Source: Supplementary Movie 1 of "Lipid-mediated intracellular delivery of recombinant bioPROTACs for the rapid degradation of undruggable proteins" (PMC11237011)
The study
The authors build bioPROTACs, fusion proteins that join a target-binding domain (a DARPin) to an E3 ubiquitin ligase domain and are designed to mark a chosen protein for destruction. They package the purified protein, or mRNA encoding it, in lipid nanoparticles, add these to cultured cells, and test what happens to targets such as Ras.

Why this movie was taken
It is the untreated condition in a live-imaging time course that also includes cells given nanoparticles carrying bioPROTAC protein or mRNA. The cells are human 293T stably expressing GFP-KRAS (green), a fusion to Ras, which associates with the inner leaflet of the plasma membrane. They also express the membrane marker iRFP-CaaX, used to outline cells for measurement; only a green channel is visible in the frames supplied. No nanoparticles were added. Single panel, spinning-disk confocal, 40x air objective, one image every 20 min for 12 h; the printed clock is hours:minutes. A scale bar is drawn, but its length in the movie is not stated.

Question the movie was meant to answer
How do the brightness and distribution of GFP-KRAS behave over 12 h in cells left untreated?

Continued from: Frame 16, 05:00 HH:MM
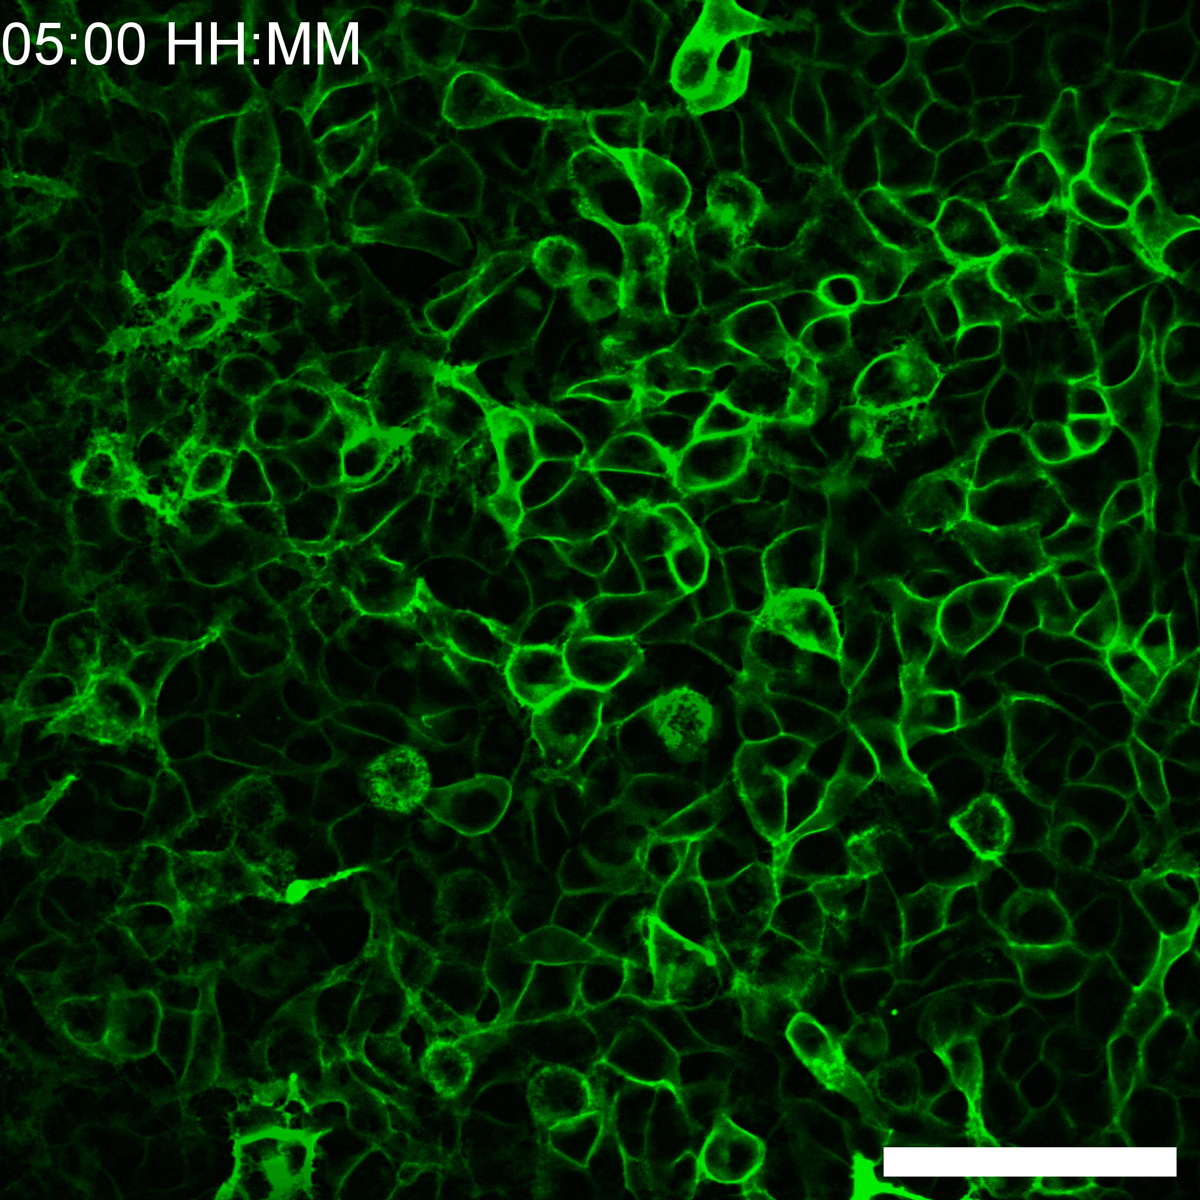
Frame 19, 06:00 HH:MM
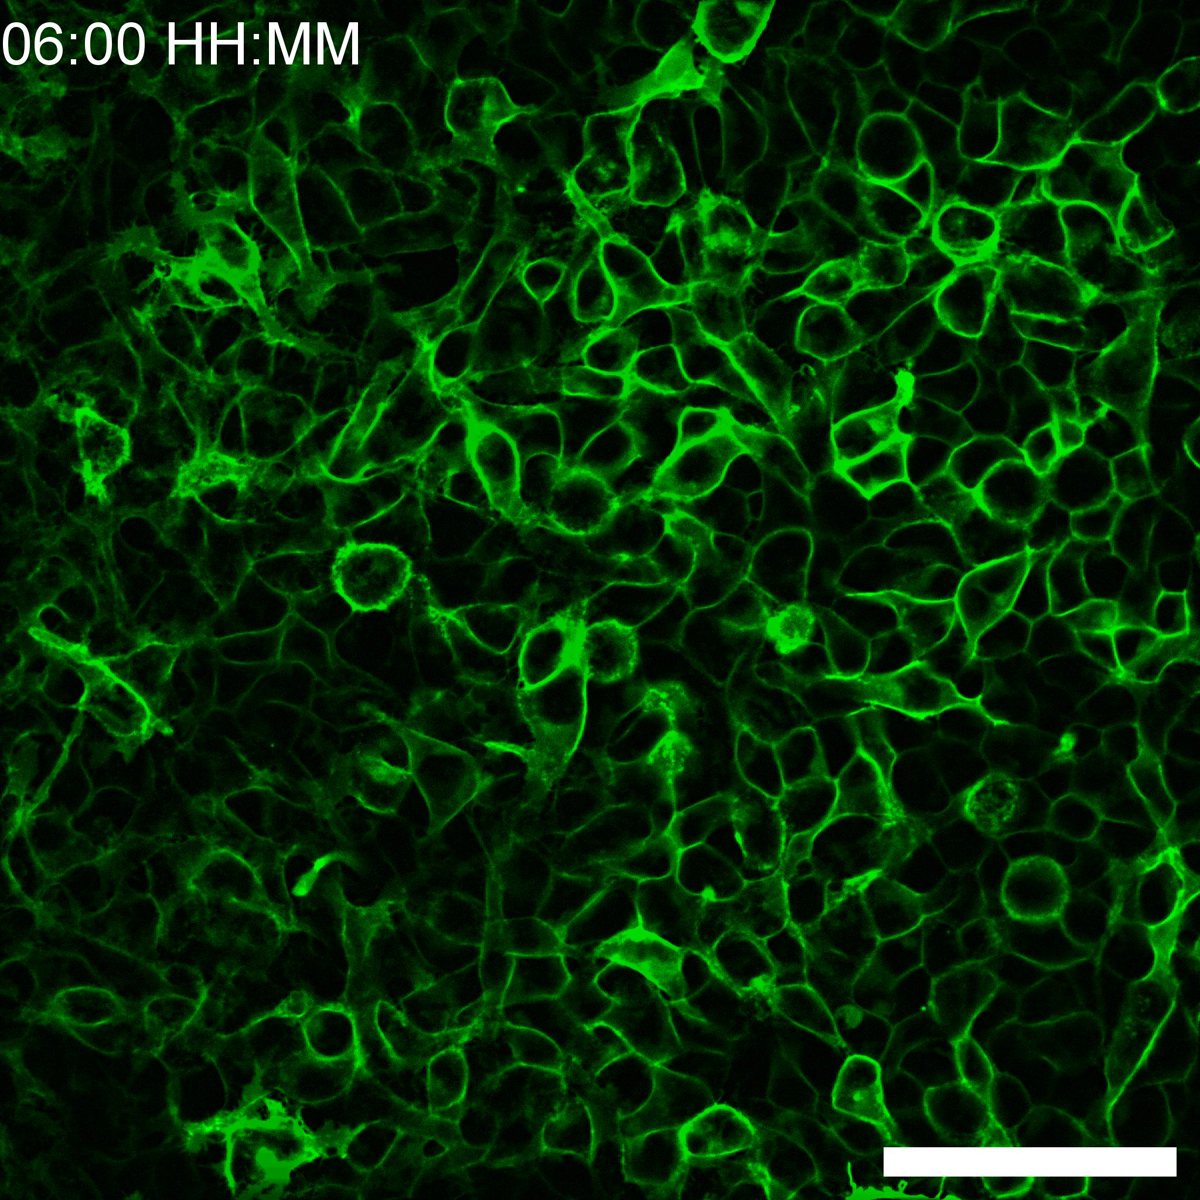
Untreated cells keep moving in and out of the rounded state, and GFP-KRAS stays on the membrane through each change. The right-hand cell of the bright central pair rounds by 05:20 and stays round. A cell left of centre does the same by 06:00, with a finely spiky rim, and a lower-right cell becomes a smooth ring; all three are probably entering mitosis. The strongly expressing teardrop cell right of centre also rounds by 05:20, but is smaller and more compact by 06:00, so death or a shift in height competes with mitosis.

The left speckled disc gives way by 05:20 to two small clusters of GFP-KRAS-lined blebs, one on each side of where its centre was. In dividing HeLa cells, blebs form mainly at the two poles in anaphase (PMC8065111), so this may be a dividing cell grazed near its top; death is not excluded, because no daughters can be followed. Right of centre, the bright pair that has shared an interface since 02:00 regains a sharp, straight border by 05:40, so these are old neighbours and not a new division. The small ring above them flattens into an angular cell, consistent with respreading.

At the top, a ring-shaped cell now sits beside a diffusely labelled one, so the earlier "compartments" may partly reflect overlapping cells. Halfway through, there is no sheet-wide loss of KRAS.

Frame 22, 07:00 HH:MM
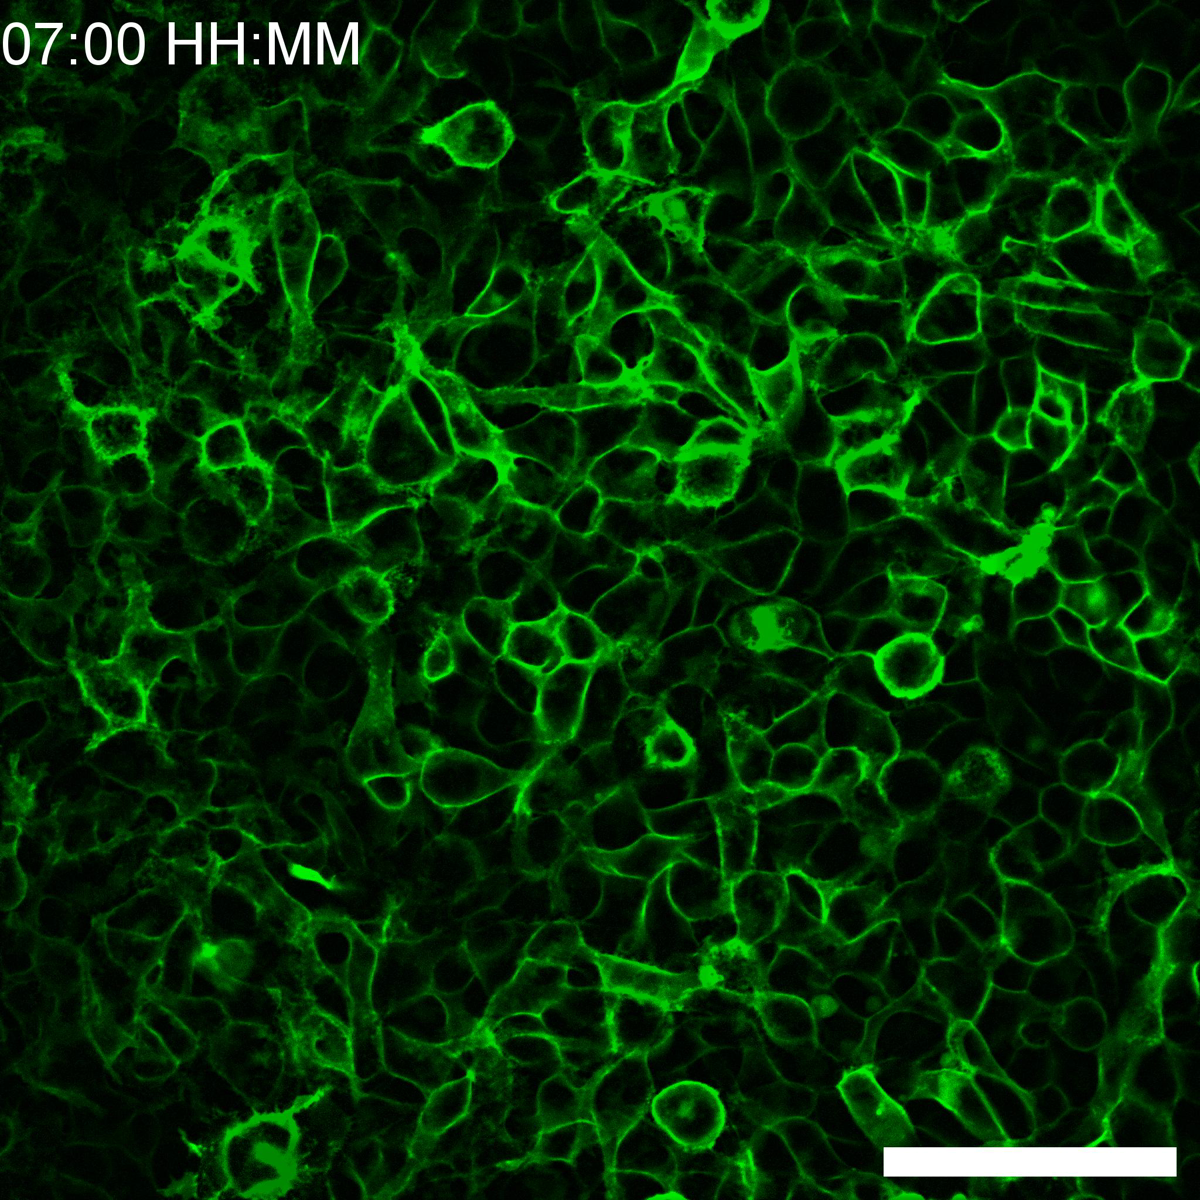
The untreated cells still complete the cycle of rounding and dividing while GFP-KRAS stays on the membrane. At the far right, a spread cell pulls into a strongly labelled oval by 06:20 and a sphere by 06:40, and by 07:00 two smaller adjoining cells occupy its place, so it has probably divided within 40 minutes of pulling in. The round cell left of centre is still single at 06:20, but by 06:40 it is two touching lobes, with small GFP-KRAS-lined blebs budding from one of them. This looks like cytokinesis, during which cells often bleb as cortical tension is released. The lower-right ring is replaced by 06:20 by two smaller angular cells facing each other across a speckled, straight interface, again suggesting division. The rounded partner in the central pair gives way to a cluster of small cells with labelled interfaces; division is possible there too.

Right of centre, a spindle cell retracts its arms and is a complete sphere by 07:00, probably entering mitosis. The compact former teardrop cell becomes a dense labelled wall with a dimmer lobe on each side, inside an oval outline. Two daughters pressed together, overlapping cells or a dying cell could each give this. Nearby, a diamond-shaped cell is replaced between 06:40 and 07:00 by a dense, knobbly body, possibly a collapsing cell or folded membrane cut obliquely.

These local changes leave labelling across the sheet without obvious overall loss.

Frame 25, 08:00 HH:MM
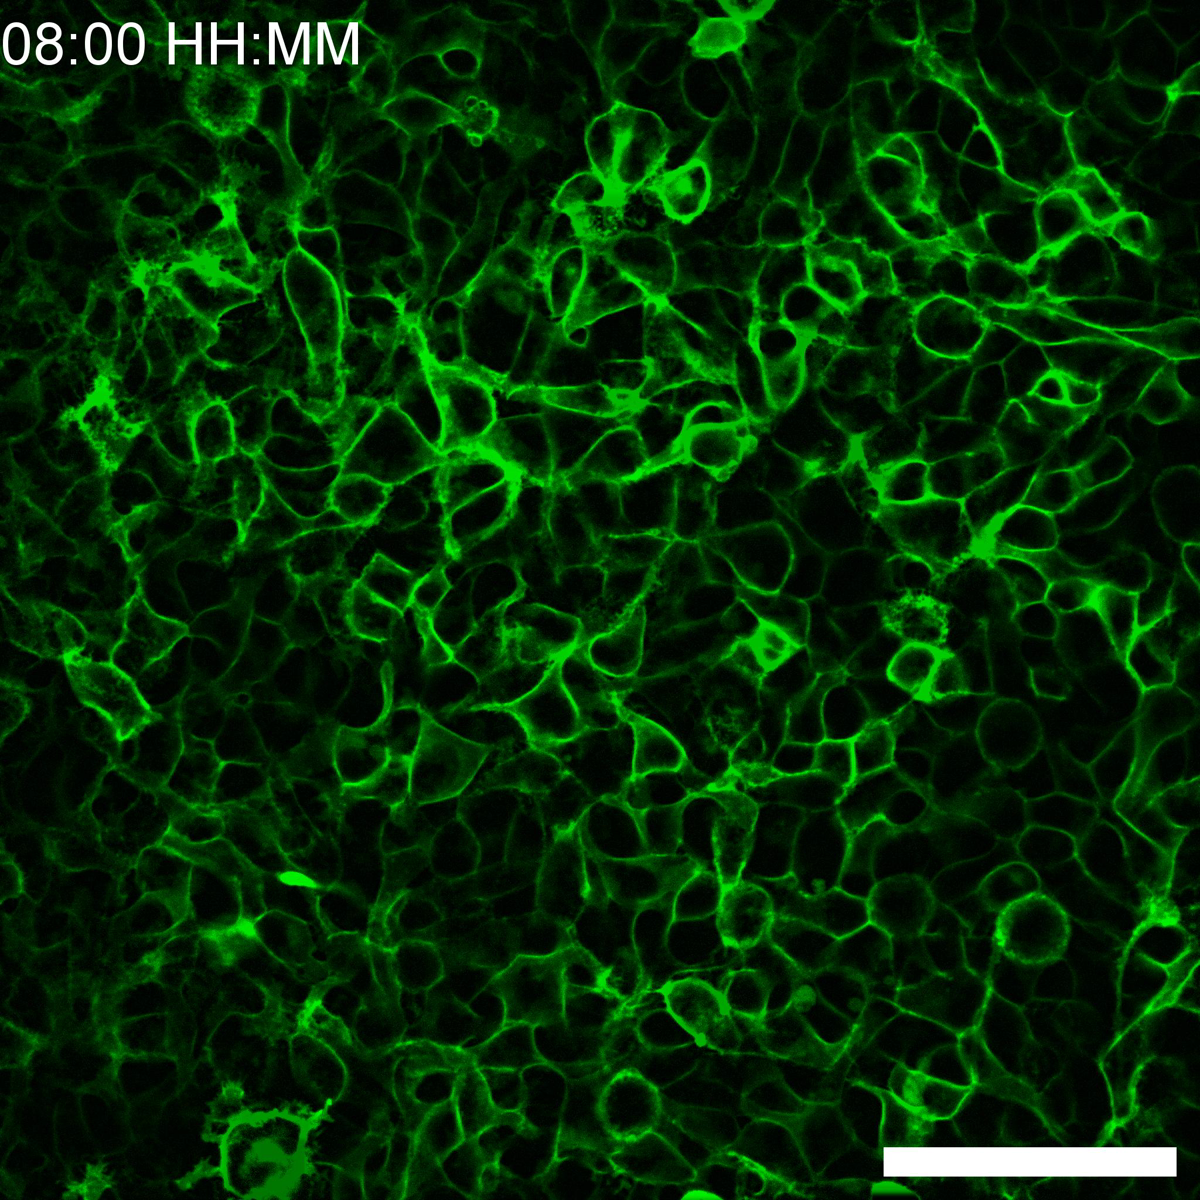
Untreated cells continue to divide and remodel, with GFP-KRAS still at their membranes. The spindle cell that rounded right of centre gains a speckled rim by 07:20 and shows only as a speckled patch at 07:40, beneath a neighbour that was already there. By 08:00 a smaller, strongly labelled ring lies near its place and shares a thick interface with the cell beside it. Division is possible, but the change of height hides the step. In the lower right, another cell goes from oval to a clear ring between 07:40 and 08:00, perhaps entering mitosis.

The teardrop-shaped cell near the top rounds into a speckled disc by 07:20 and a clear ring by 07:40; by 08:00 it is a smaller body carrying several small GFP-KRAS-lined blebs. Apoptosis could do this, but so could the blebbing of a dividing cell, as in the two-lobed cell at 06:40. The compact former teardrop cell right of centre becomes an angular, spread cell around two dark spaces by 08:00, which argues against death there. The knobbly body on the right opens into a star-shaped junction between neighbours, so my earlier suggestion of collapse is weakened and folded membrane favoured. Sheet-wide labelling persists.

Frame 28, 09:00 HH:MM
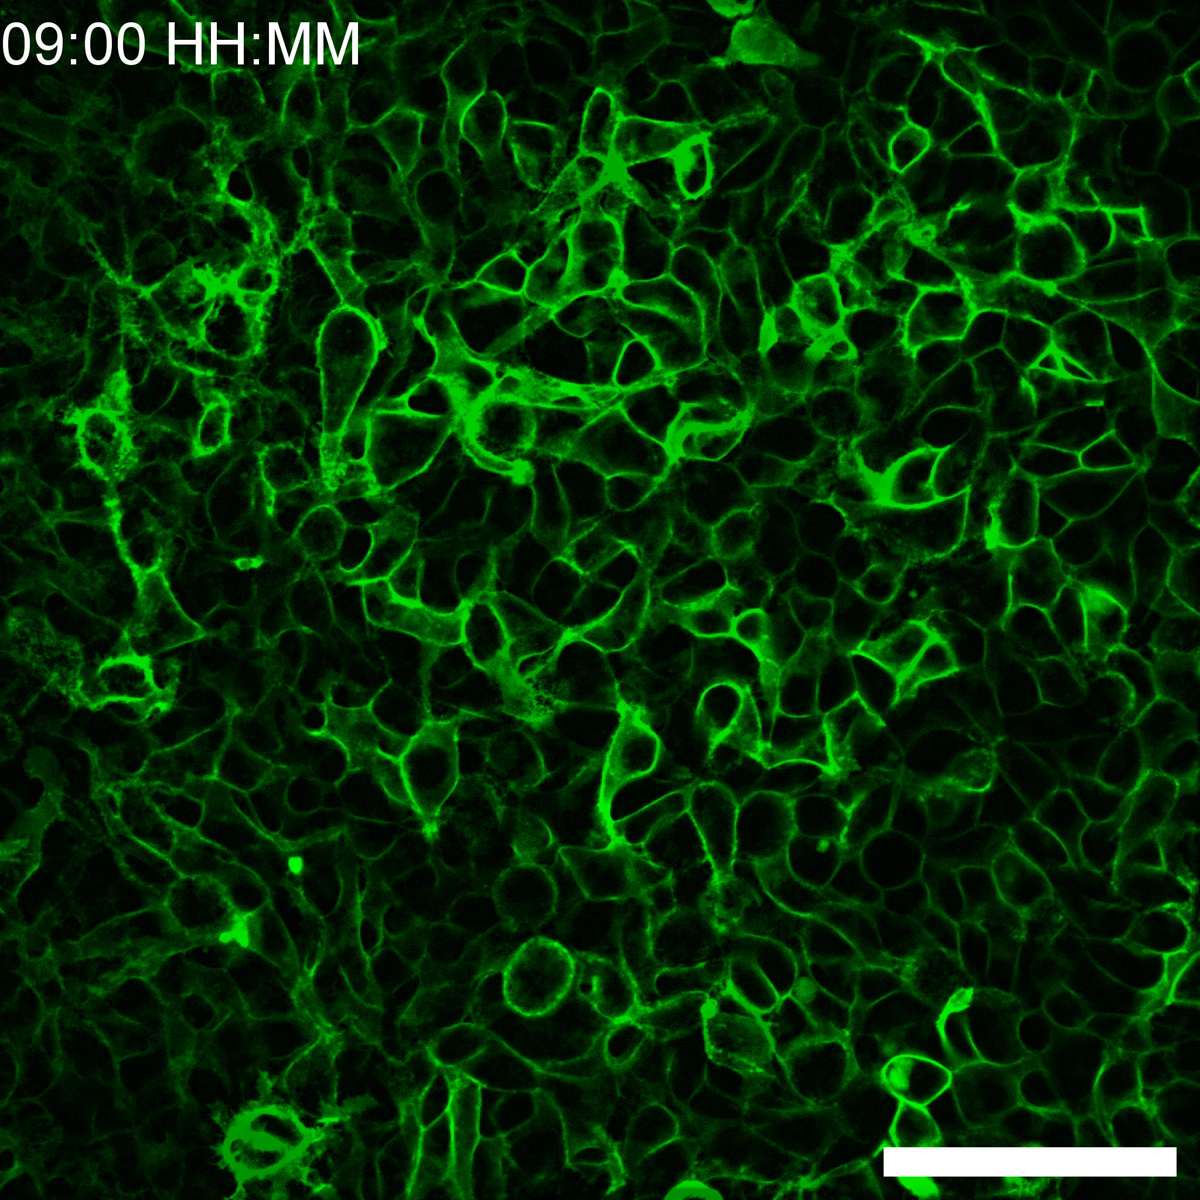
The untreated cells keep dividing, respreading and wrapping around one another, with GFP-KRAS still marking their membranes. In the lower right, the cell that rounded by 08:00 is a two-lobed body with a waist by 08:20, a clear view of cytokinesis. Near the top, the small blebbing body is replaced by 08:20 by a bright ring and a dimmer round cell that meet at an intensely labelled spot, and by 08:40 two angular cells adjoin there. The blebs therefore probably belonged to a dividing cell, whose daughters then respread, and not to an apoptotic one.

The ring right of centre opens into an angular cell, separated from its neighbour by a thick, straight, labelled interface at 08:40 and 09:00, as daughters could be after respreading. Above centre-right, a polygonal cell becomes a sphere by 08:20, but only a smaller, fuzzier ring is left by 08:40; division or a change in height could explain this. In the lower centre, a large ring newly appears by 09:00, perhaps a cell entering mitosis.

Near the middle, a strongly expressing cell curves around a rounded neighbour by 09:00, probably close contact rather than engulfment. A faint speckled patch below them resolves into a clear ring, again favouring grazed surface over blebbing. Labelling shows no obvious sheet-wide loss, so KRAS supply still appears to match turnover and dilution.

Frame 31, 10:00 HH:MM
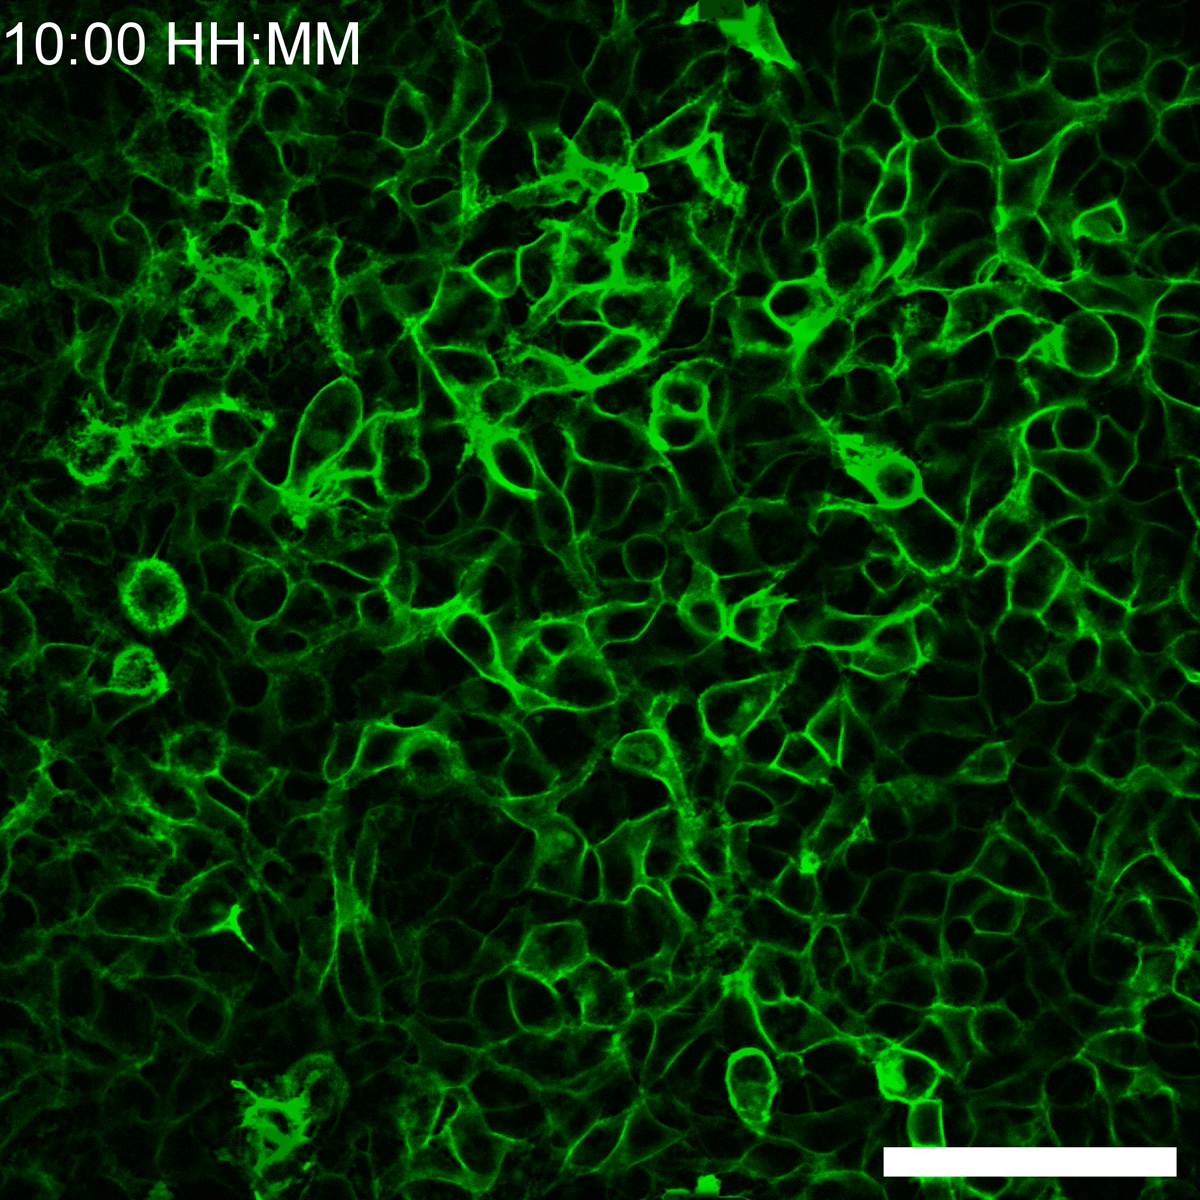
The untreated sheet keeps reshaping and rounding, and GFP-KRAS stays at the membrane. On the left, an angular, strongly outlined cell stays spread until 09:40, then is a sphere with a finely spiky rim by 10:00. This fast retraction is probably mitotic rounding, the spikes being microvilli or retraction fibres, though detachment would look similar. In the lower centre, the large ring is still single at 09:20, and by 09:40 two smaller cells meet across a labelled interface in its place, becoming angular by 10:00. It has probably divided, although I see no furrow.

Near the middle, the crescent-shaped cell lies against a second compartment at 09:00, and the two round up into stacked rings between 09:20 and 10:00. Their shared wall was there before the rounding, so two cells pressed together, or one wrapping a neighbour, fits better than a new division. Right of it, another strongly expressing cell thickens into a ring around a dark centre, which could be its own nucleus or an enclosed neighbour.

Borders remain labelled and most interiors dark, with no sheet-wide loss at ten hours.

